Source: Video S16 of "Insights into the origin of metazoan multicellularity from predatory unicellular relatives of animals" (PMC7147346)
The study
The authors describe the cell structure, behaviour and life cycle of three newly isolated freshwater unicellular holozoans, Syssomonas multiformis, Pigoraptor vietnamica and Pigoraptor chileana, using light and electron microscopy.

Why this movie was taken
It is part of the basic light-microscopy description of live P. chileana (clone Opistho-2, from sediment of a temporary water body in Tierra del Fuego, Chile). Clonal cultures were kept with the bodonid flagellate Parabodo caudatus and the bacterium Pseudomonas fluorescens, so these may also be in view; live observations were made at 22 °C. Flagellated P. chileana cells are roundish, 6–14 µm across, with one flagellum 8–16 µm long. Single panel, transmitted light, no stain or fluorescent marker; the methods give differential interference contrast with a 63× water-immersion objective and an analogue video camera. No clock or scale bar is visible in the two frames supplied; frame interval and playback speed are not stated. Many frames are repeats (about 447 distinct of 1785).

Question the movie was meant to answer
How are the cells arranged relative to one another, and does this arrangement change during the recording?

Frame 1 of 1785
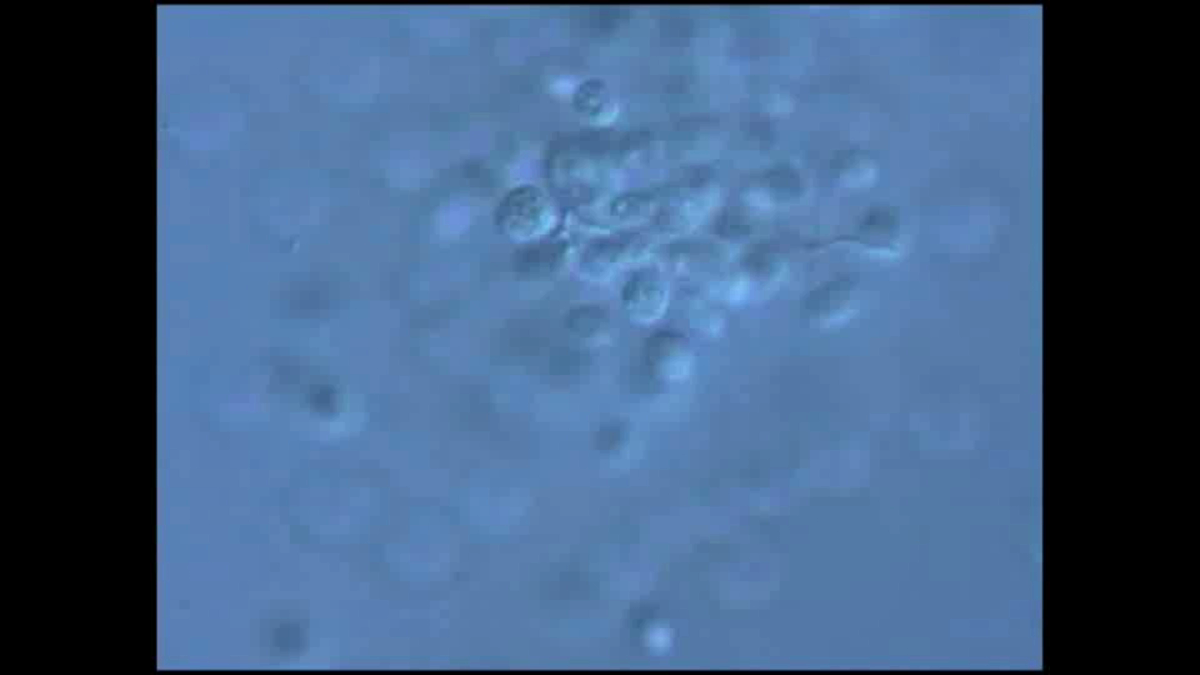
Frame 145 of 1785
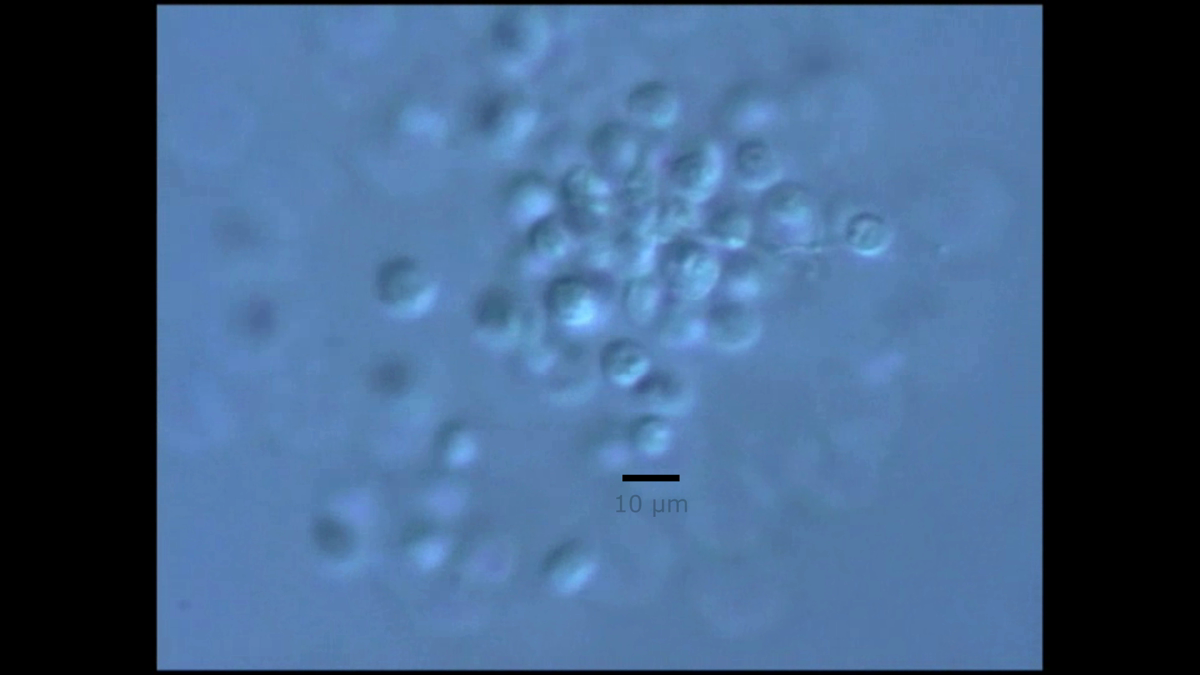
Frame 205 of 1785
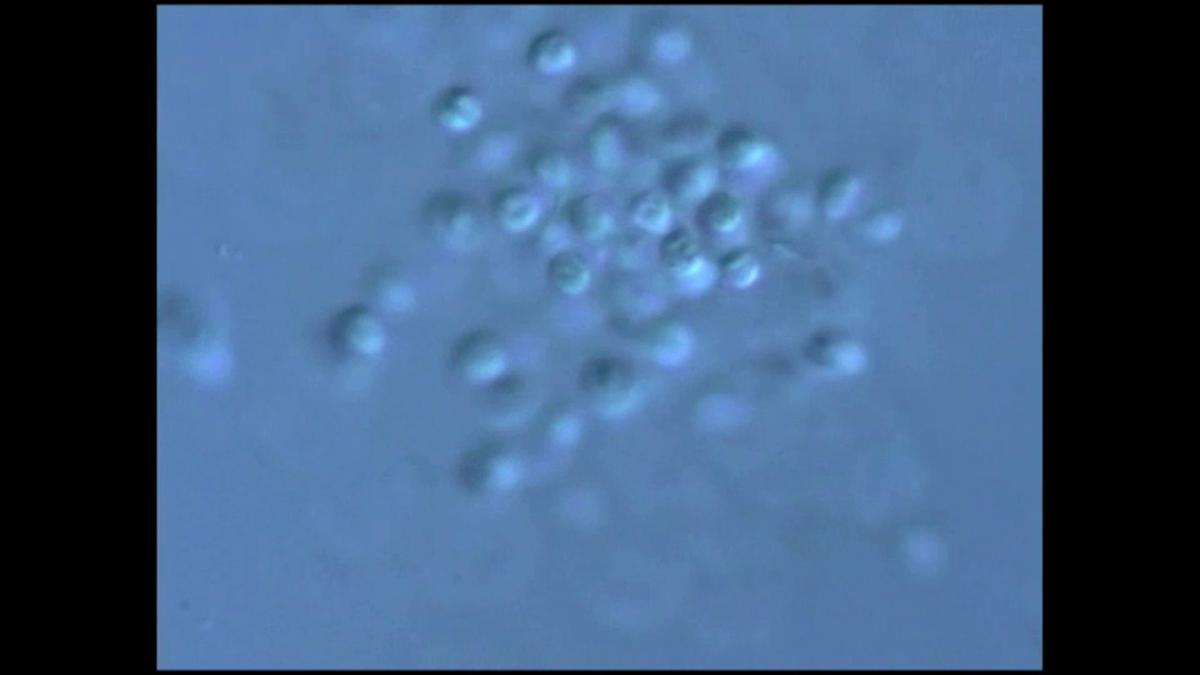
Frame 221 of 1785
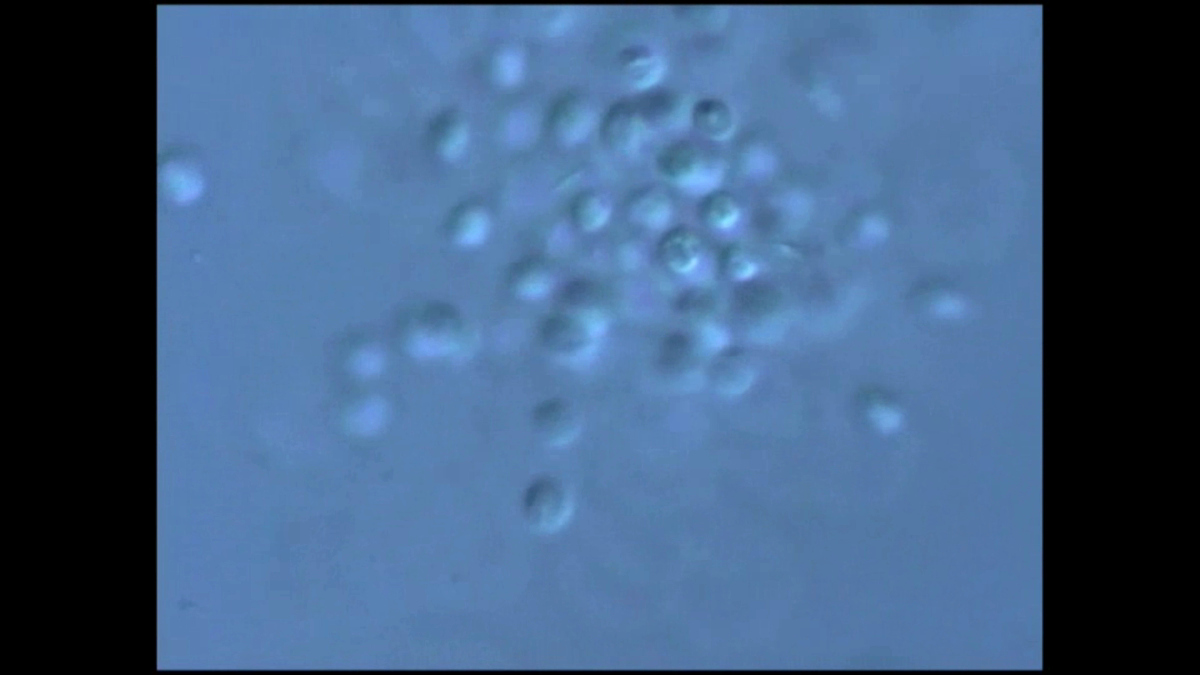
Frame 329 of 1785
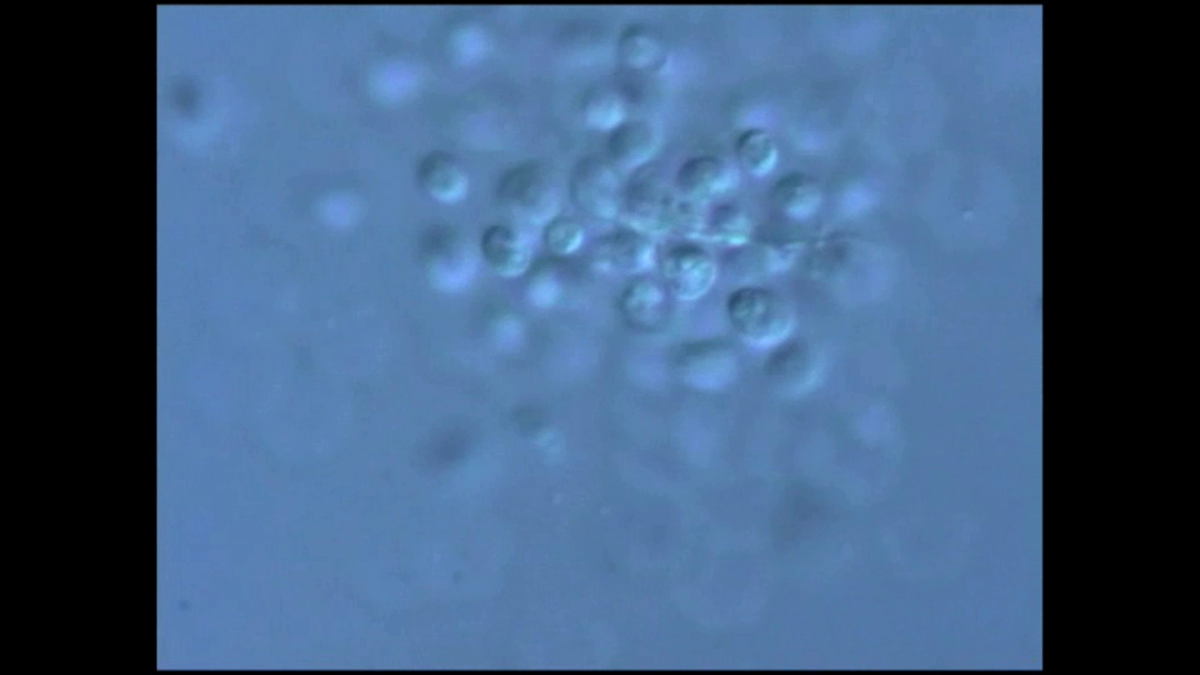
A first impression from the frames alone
The whole gathering is organised around one immobile branched strand that outlasts every cell. Seen: the fork is present beside the crowd at the start, stays in place while neighbours are exchanged, can be traced into the core (about 1224 and 1479), and is bare at the end. The core cells surround its inner half, and the last cells held there touch or overlap it. Inference: attachment to a common object, rather than an ordered cell-cell colony, may seed the core. The strand could be bacterial filaments, debris, remains of shared prey or cell-secreted material. Feeding on it is not visible. If it is only a foothold, adhesion to fibres alone can gather these relatives of animals; if it is food, the aggregate is a feeding group.

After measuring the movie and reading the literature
Cell crowd disperses, leaving a fixed branched strand
In one movie, a temporary crowd of single-celled animal relatives sits mainly on one end of a fixed branched thread that stays when the cells leave; one sister movie shows a similar thread beside a dead prey cell that disappears under the crowd, so shared food may be the reason for gathering, but this was not tested.

What is untested comes first: no movie compares prey, clean fibre and bare glass, no prey is identifiable in S16, and contact in depth was not measured. The cause of the gathering is therefore inferred.

What is seen: in this one P. chileana movie a branched thread about 62 µm long is present at the first frame. Its fork matches in 280 of 595 kept frames, with median offsets under about 1 µm in 10 of 11 windows. The cells are concentrated at its inner half: in frames 860-1030 about 17 cell equivalents there, 5.5 on the outer half, and 0.03 and 1.6 in two control boxes. The outer value exceeds the controls, so some association with the whole strand is possible. The core shrinks to one cell, and the thread is bare only in the last 10-15 frames. The observation holds; 'organised around the strand' goes further than the pixels do.

The best available comparison is S15, the only other P. chileana movie in the list. The authors label a dead Parabodo, which lies at the foot of a Y-shaped strand. A crowd builds, the granular body appears to shrink and is gone at the end, and a bare Y remains. The Y is recognised before and after (0.89-0.94 and 0.99, null 0.56) but not in mid-movie (0.43-0.57). Thus the later crowd did not make its arms; the first cells might have. Nine of nine other fixed objects there are not crowded (poor alignment late in the movie). In S14, P. vietnamica gathers at a labelled dead prey and not at two debris clumps. No branched strand is visible there at the start, although a fine beaded line appears late.

The first reader's contrast, common object rather than cell-cell cohesion, is too sharp: a clump of about 5-7 cells lies off the strand in frames 1276-1378 and stays together.

My reading, at about 55%, is that S16 is a late stage of joint feeding and the strand is residue or debris beside the food. A foothold role stays open at about 20%. The paper, the only one I opened, reports joint feeding, easily dispersing aggregations and probable chemical attraction; the strand was not mentioned in the passages read. Fig. 11, Fig. 6 and Additional file 1 page 1 show no such strand. Fig. 1 remains unopened because calls ran out. What may be new is small: the strand that outlasts the crowd in both P. chileana movies, and a possible link between two behaviours illustrated separately.

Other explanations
1. The strand is an adhesive foothold that seeds the gathering (first reader). For: it is fixed, the last cells overlap it in projection, and its outer half holds more cells than controls in 860-1030. Against: the core is at one end, the outer half falls to 1.9 by 1030-1220, and a rod and 8 other objects in S15 gather no crowd. These are different objects from the strand, so the test is indirect. About 20%.

2. Cell-cell aggregation that happens to sit on a strand. For: the authors' title, the off-strand clump, the strand-free Syssomonas aggregates. Against: the last cells remain at one place. About 15%; it can act together with feeding.

3. The strand is food. For: the paper says these species can take bacterial clusters. Against: no loss of the fork was noticed, but its mass was not measured. About 6%.

4. The strand is secreted by the cells. Against: present at frame 1 of S15, when only about 3 cells are near. Those 3 cells, or earlier ones, are not excluded, and the stem of the Y is seen clearly only at the end. About 4%.

5. Focus or contrast artefact: under 1%.

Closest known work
PMC7147346 (source; the only paper opened, read in part): P. chileana and P. vietnamica joint feeding on dead Parabodo and easily dispersing aggregates. Same: crowd on a fixed point, then dispersal. Left as new: the strand, its survival after dispersal in both P. chileana movies, and the suggestion that S16 is also a meal.

Seen as search abstracts only: PMC13171883 (Capsaspora aggregation triggered by lipids; cue-driven, but amoeboid and without a strand in the abstract), PMC12422584 (Capsaspora motility responds to prey proteins and peptides; a lead only), PMC13366479 (aggregation in a unicellular relative of animals; relation to this case unchecked), PMC11822879 (a cercozoan flagellate feeding on dead algae; distant analogue).

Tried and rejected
A mask against a late-frame background saturated because focus alters the strand; not used. A cell mask returned a picture but no counts and was replaced. A first S15 alignment jumped by about 50 px and was replaced (447 of 579 frames passed). Inner-tip and upper-branch templates in S16 were too dependent on focus to measure movement. A search of the first S16 frames for a granular dead prey found only granular cells that could be Pigoraptor. Prey shrinkage in S15 was judged by eye, not measured.

